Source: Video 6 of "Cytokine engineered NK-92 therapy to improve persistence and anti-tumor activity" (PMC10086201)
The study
The authors engineer the human natural killer cell line NK-92 to carry interleukin-2 (IL-2) tethered to its plasma membrane ("MBP NK" cells; the construct also carries mCherry), and compare these with parental NK-92 cells in growth and in action against tumour cells.

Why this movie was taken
It belongs to a set (Videos 1-6) of live confocal imaging of NK cells and K562 human leukaemia cells confined together in small PDMS microwells, in medium without added IL-2, at different effector-to-target ratios. NK cells are stained with CellTracker blue; K562 cells with calcein AM (green, live-cell dye); ethidium homodimer 1 (red) in the medium marks dead cells. Grey is transmitted light. The central well starts with one blue and two green cells, i.e. a 1:2 ratio. The file has no descriptive caption; from its place in the series it is probably the MBP NK condition, but this is not certain. Frame interval, duration and scale are not given.

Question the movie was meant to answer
What happens to K562 cells sharing a microwell with an NK cell at this ratio, and when?

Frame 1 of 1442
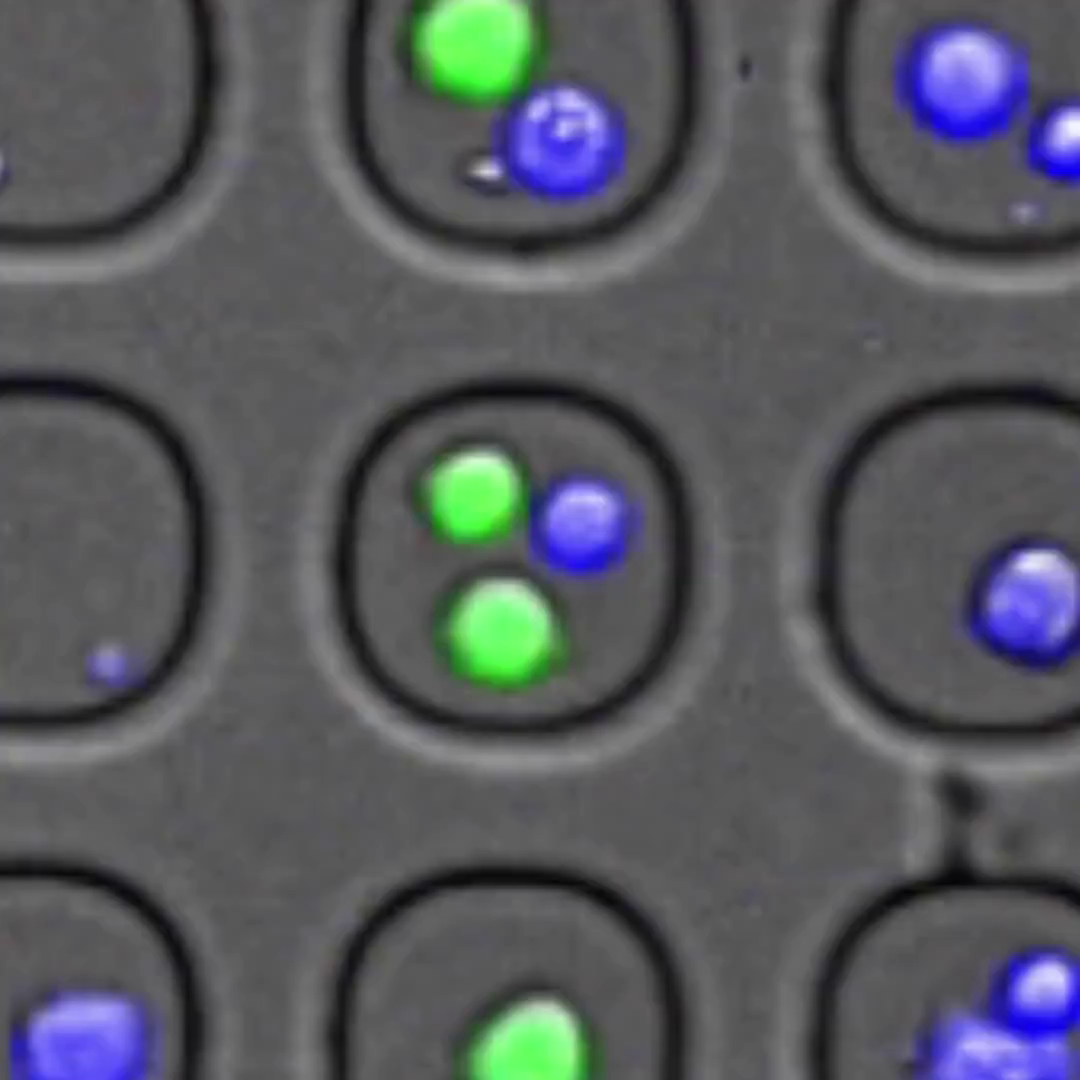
One NK-92 cell is confined with two living K562 leukaemia cells, so it must deal with both targets or leave one untouched. K562 cells carry almost no MHC class I, so they give little inhibitory signal to NK cells, although NK-92 itself lacks most inhibitory KIRs and depends largely on activating receptors. In other work, a recognised target is gripped through integrins, the NK cell moves its lytic granules to the synapse, and perforin and granzymes are released; a surviving NK cell can then detach and kill again (PMC1828617). NK-92 normally needs IL-2, which this medium lacks, so tethered IL-2, if these are MBP NK cells, would have to sustain the killer.

At the start, both K562 cells hold calcein evenly, showing active esterases and intact membranes, and no cell shows ethidium, which enters only once the membrane fails. The NK cell, marked by CellTracker, is rounded and lies beside the smaller K562 cell, nearly or just touching it; no flattened interface suggests a mature synapse yet. The second K562 cell sits apart. The well above holds another NK cell already touching a K562 cell, so it is a second encounter to follow. Other wells hold NK cells with no target in view, or, below, a K562 cell with no NK cell in view, and may serve as rough comparisons, though several are cropped.

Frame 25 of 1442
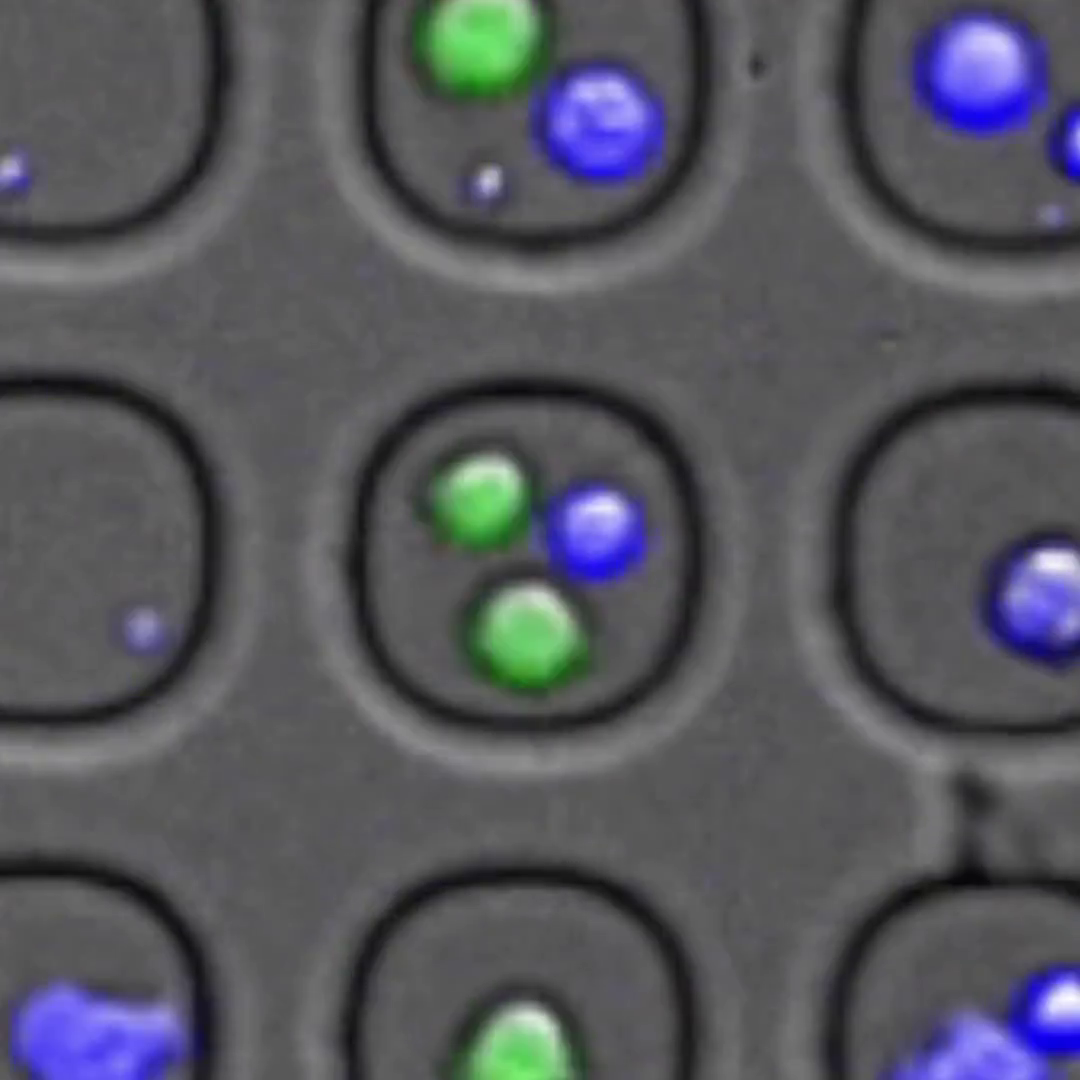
The NK cell has not yet engaged either K562 cell. It stays round, and its loose approach to the smaller target has not tightened into a flattened interface; a narrow gap remains between them. The larger K562 cell has shifted a little toward the NK cell, which could be passive drift or weak crawling. The NK cells are not inert as a population: one in a neighbouring well stretches from a compact shape into an elongated, irregular one, probably through actin-driven protrusion.

Both K562 cells lose calcein brightness, but so does the K562 cell with no NK cell in view, so bleaching or dye efflux explains this better than lytic damage. They keep intact outlines, and no ethidium appears, so there is no sign of killing.

In the well above, the NK cell and K562 cell that were touching now have a slight gap between them, with the target still alive, so that first contact has not committed the target to rapid death.

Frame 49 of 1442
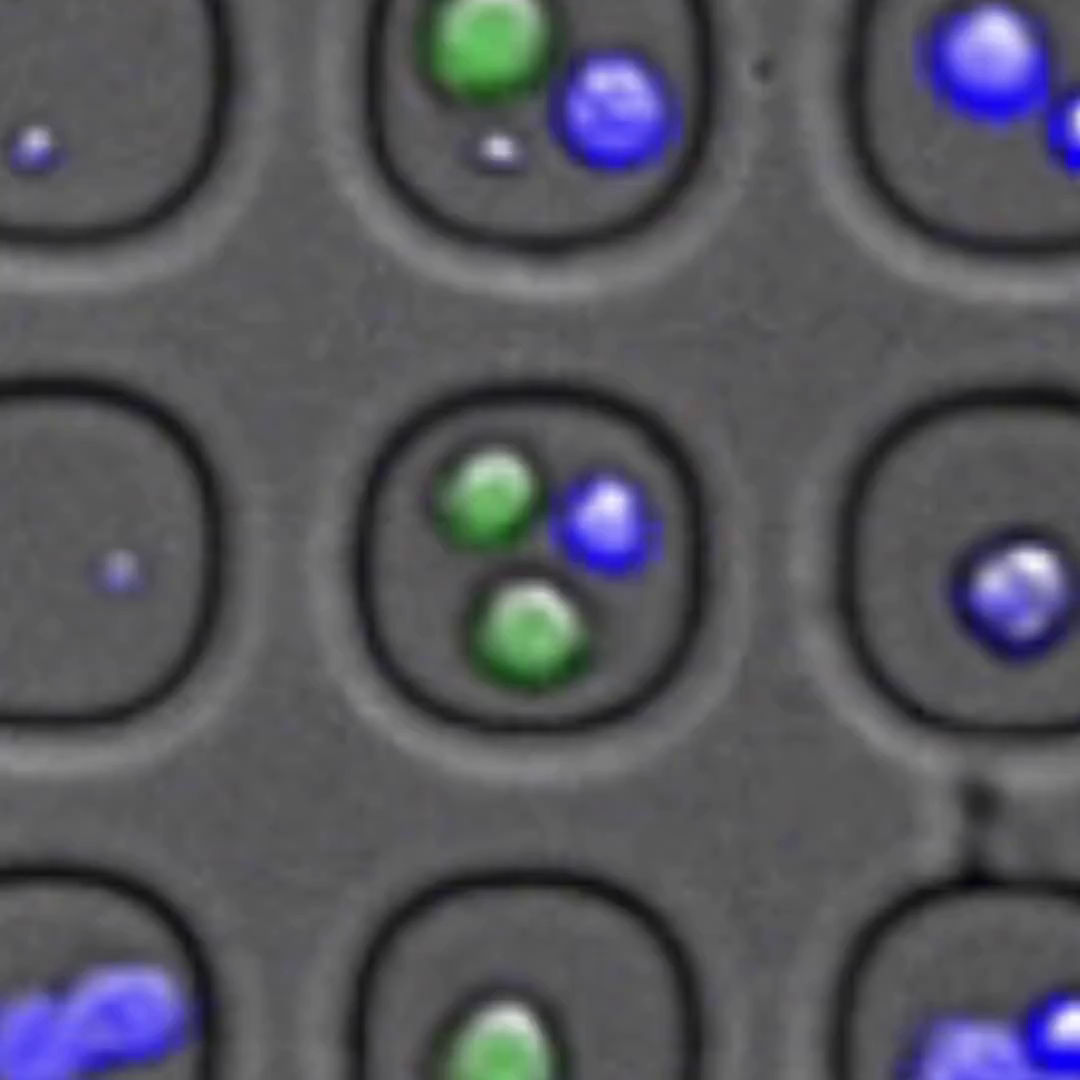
The central NK cell is still not committed to a target. Its outline turns from round to slightly tapered, which may reflect early cortical actin remodelling, but the taper does not point at either K562 cell. A narrow gap to the smaller target remains, so I see no synapse. Once the field's slight drift is discounted, the three cells hold nearly the same arrangement.

Other NK cells are more active. The one in the well beside this trio moves inward by about a quarter of its diameter and stays round, but its CellTracker dims clearly. The central NK cell dims much less, so this is more likely a change of height or focus, or dye loss peculiar to that cell, than general bleaching. The irregular one diagonally below becomes two-lobed. That could be a single cell constricting as it crawls, or two cells in contact; the cropped view cannot separate these. Motility therefore persists without added IL-2, though this early it could reflect earlier IL-2 exposure.

Calcein dims again in every K562 cell, including the one without a visible NK cell, strengthening the case for bleaching or efflux. No ethidium appears, so all the visible targets still have intact membranes.

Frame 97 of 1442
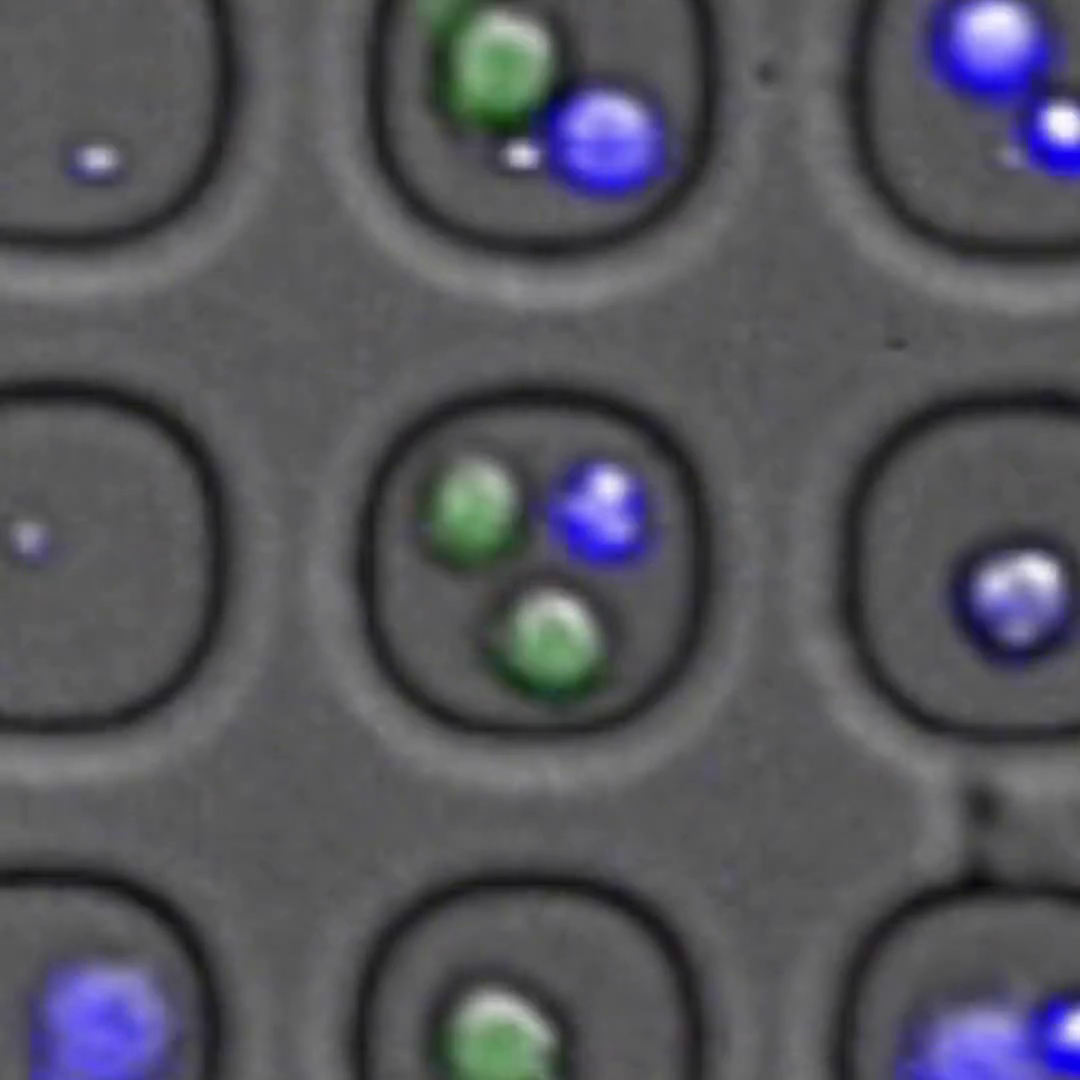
The central NK cell is remodelling its surface but has not engaged a target. It skews into a taper pointing away from the smaller K562 cell, then pulls back into a compact, lumpy outline, probably by actin protrusion and contraction. Meanwhile the smaller K562 cell shifts away from it and the larger one shifts sideways beneath it, leaving clear gaps to both, so any early contact has not matured into a stable synapse.

In the well above, the NK cell and K562 cell come back to near contact. A faint, soft-edged body filled with calcein also appears against the far side of that target, at the edge of the view; it could be a second K562 cell or a large bleb on the first, and the cropped view cannot yet separate these. Diagonally below, the two-lobed NK profile gives way to one rounded body, which suits a single cell retracting, though a partner may have left the view.

Calcein keeps fading, including in the K562 cell without a visible NK cell, and no ethidium appears: still no evidence of killing.

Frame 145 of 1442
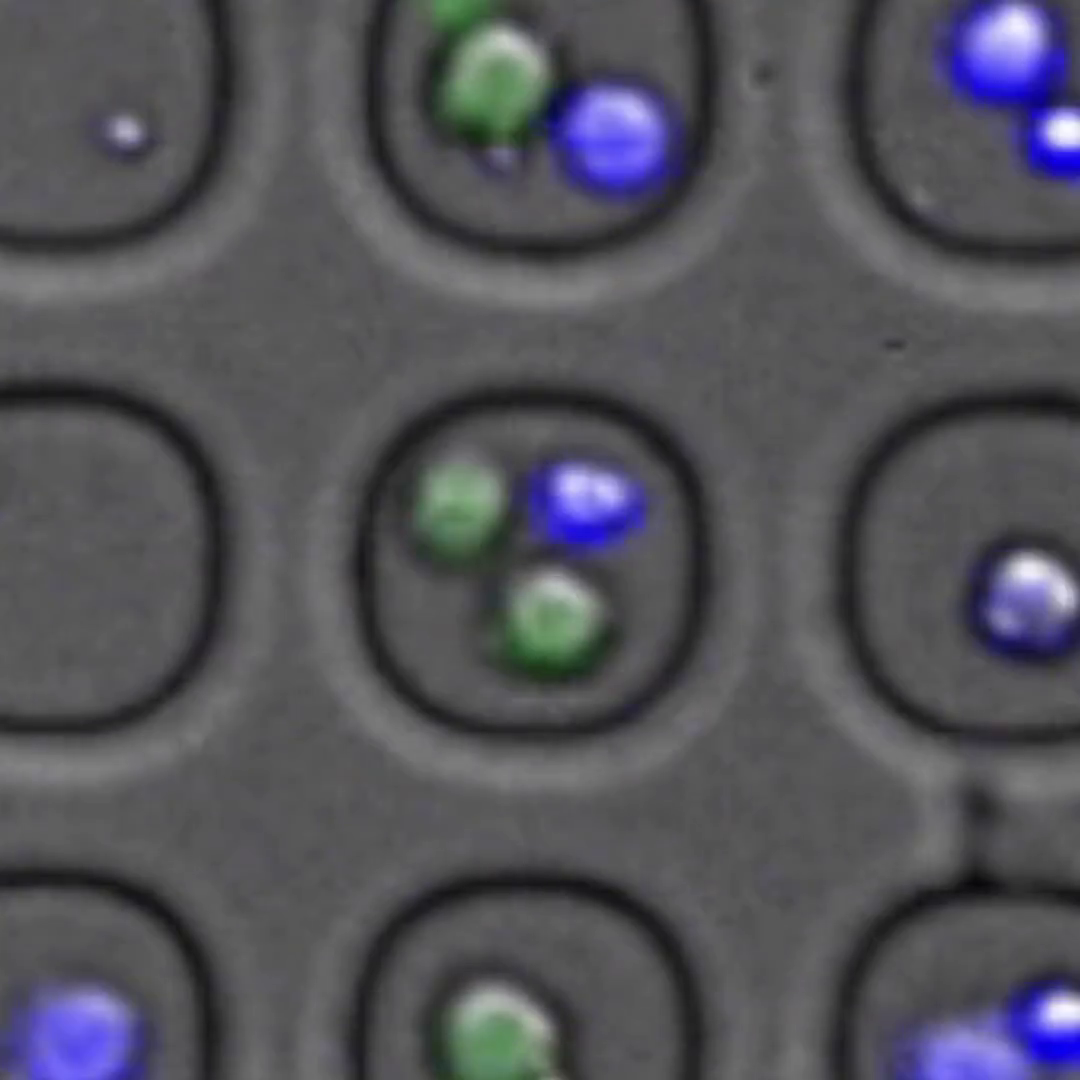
The central NK cell is now probing the smaller K562 cell more actively, but has not formed a lasting conjugate. It reshapes from a compact, lumpy body into a wedge whose broad side faces that target and almost closes the gap, then pulls back slightly while staying elongated. This is probably actin-driven protrusion followed by contraction; a mature synapse would be expected to hold the two cells together. The larger K562 cell also comes closer beneath it, so the trio is more compact and both targets are within easy reach.

The smaller K562 cell now looks paler than its larger neighbour, a difference that general bleaching alone would not explain. It could be early injury, but a change of focus or faster dye efflux is equally possible, since its outline stays intact and no ethidium appears.

In the well above, the NK cell stays in near contact with its living target, so a longer encounter may be under way there, still without a kill.

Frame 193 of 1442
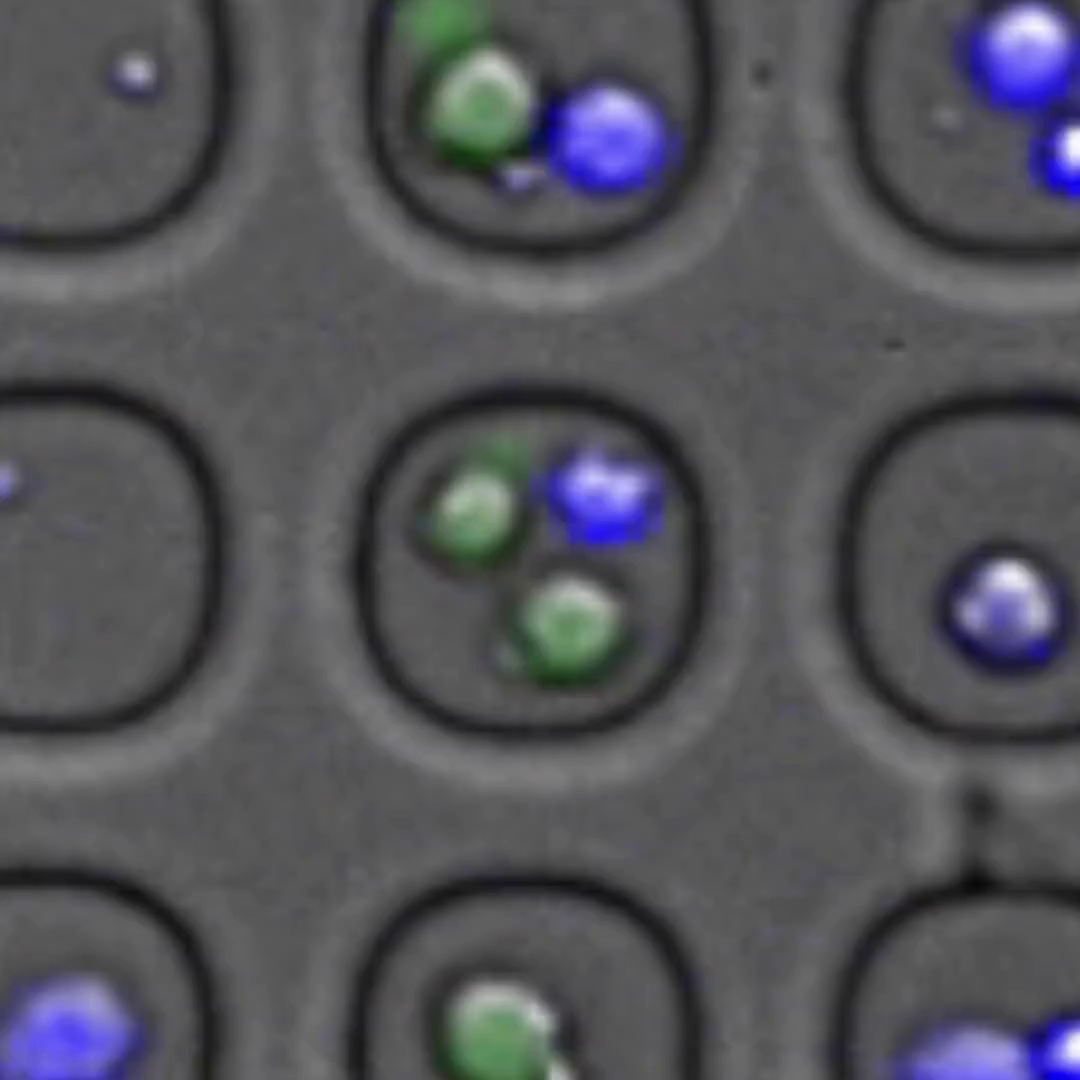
The smaller K562 cell shows its first clear structural change, possibly early injury from the NK cell. Late in this interval a faint, calcein-filled bulge appears on its side near the NK cell, while the main body looks smaller and more sharply outlined. This is probably a bleb, where pressure pushes out membrane that has come loose from the cortex. In other work such blebbing can follow granzyme-triggered caspase activity or perforin damage, but live cells also bleb spontaneously, and the bulge could be debris or a fragment out of focus. Calcein is retained and no ethidium appears, so death is not established. The body now matches its neighbour in brightness, so the paleness I noted earlier was probably focus.

The NK cell tilts into an oblong, then becomes lobed, consistent with continued actin-driven probing, yet shows no broad, flattened synapse. The larger K562 cell stays round and calcein-positive, with a small faint body at its edge that may be a bleb or debris. In the well above, the NK cell remains beside its target without visible killing, while the soft calcein-filled body against that target persists.

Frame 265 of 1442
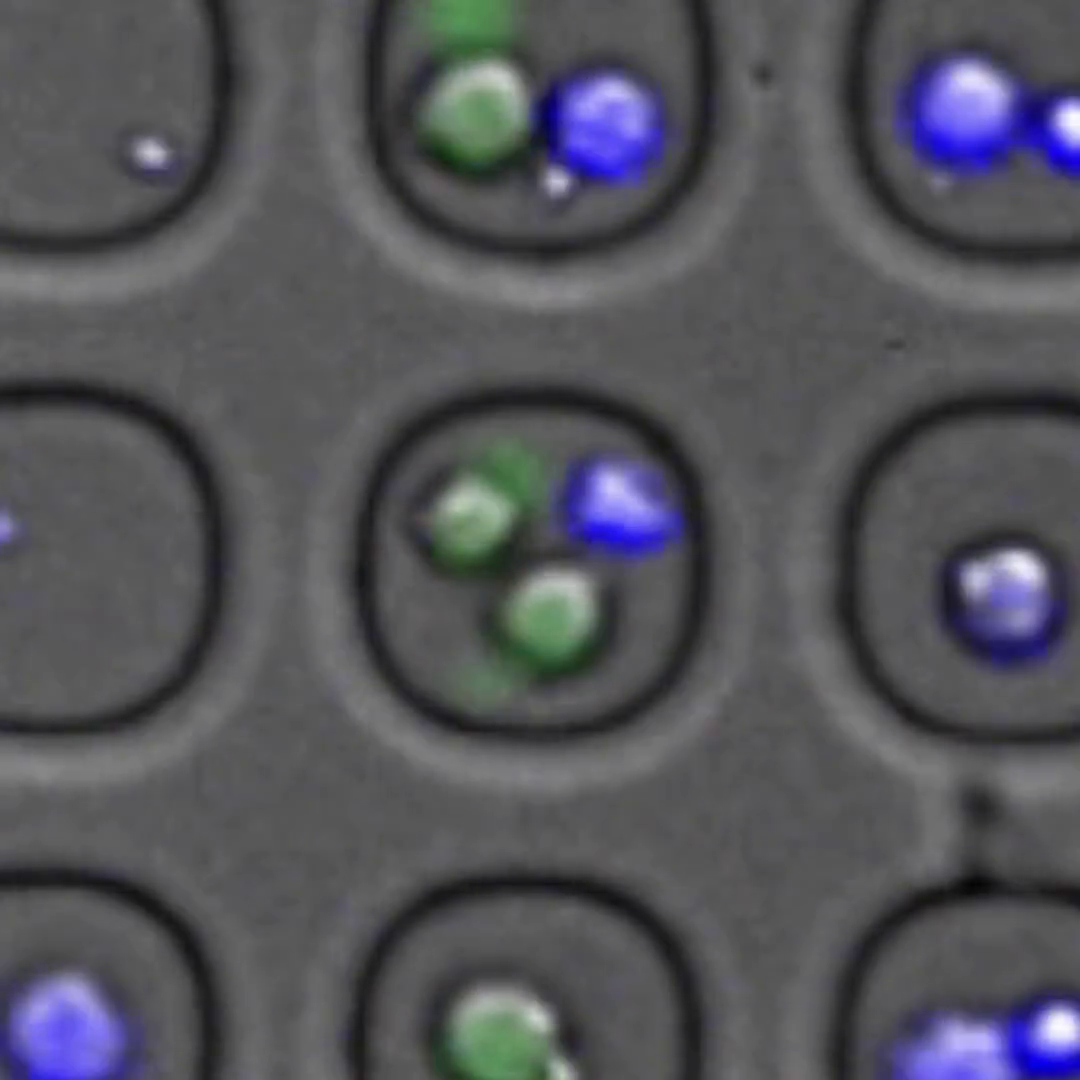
Both central K562 cells now appear to be blebbing, which makes NK-induced injury more likely. The smaller target's bulge persists and enlarges, whereas blebs on healthy cells usually retract, and its body stays small and slightly angular. The larger target, smooth apart from a small body at its edge, gains a diffuse calcein-filled bulge on the side away from the NK cell that ends up extending well beyond its outline. Both bulges hold calcein and no ethidium appears, so membranes still seem sealed. That fits granzyme-driven apoptosis, with caspases overactivating cortical contraction, better than outright lysis.

The NK cell smooths from lobed to oblong, then to a wedge, and drifts away from the smaller target. If it caused the injury, brief earlier contacts probably sufficed, but I saw no firm synapse with either target.

In the well above, the soft calcein-filled body against the target looks just like these bulges, which favours a large bleb over a second cell. The K562 cell without a visible NK cell shows no comparable bulge, though its view is cropped.

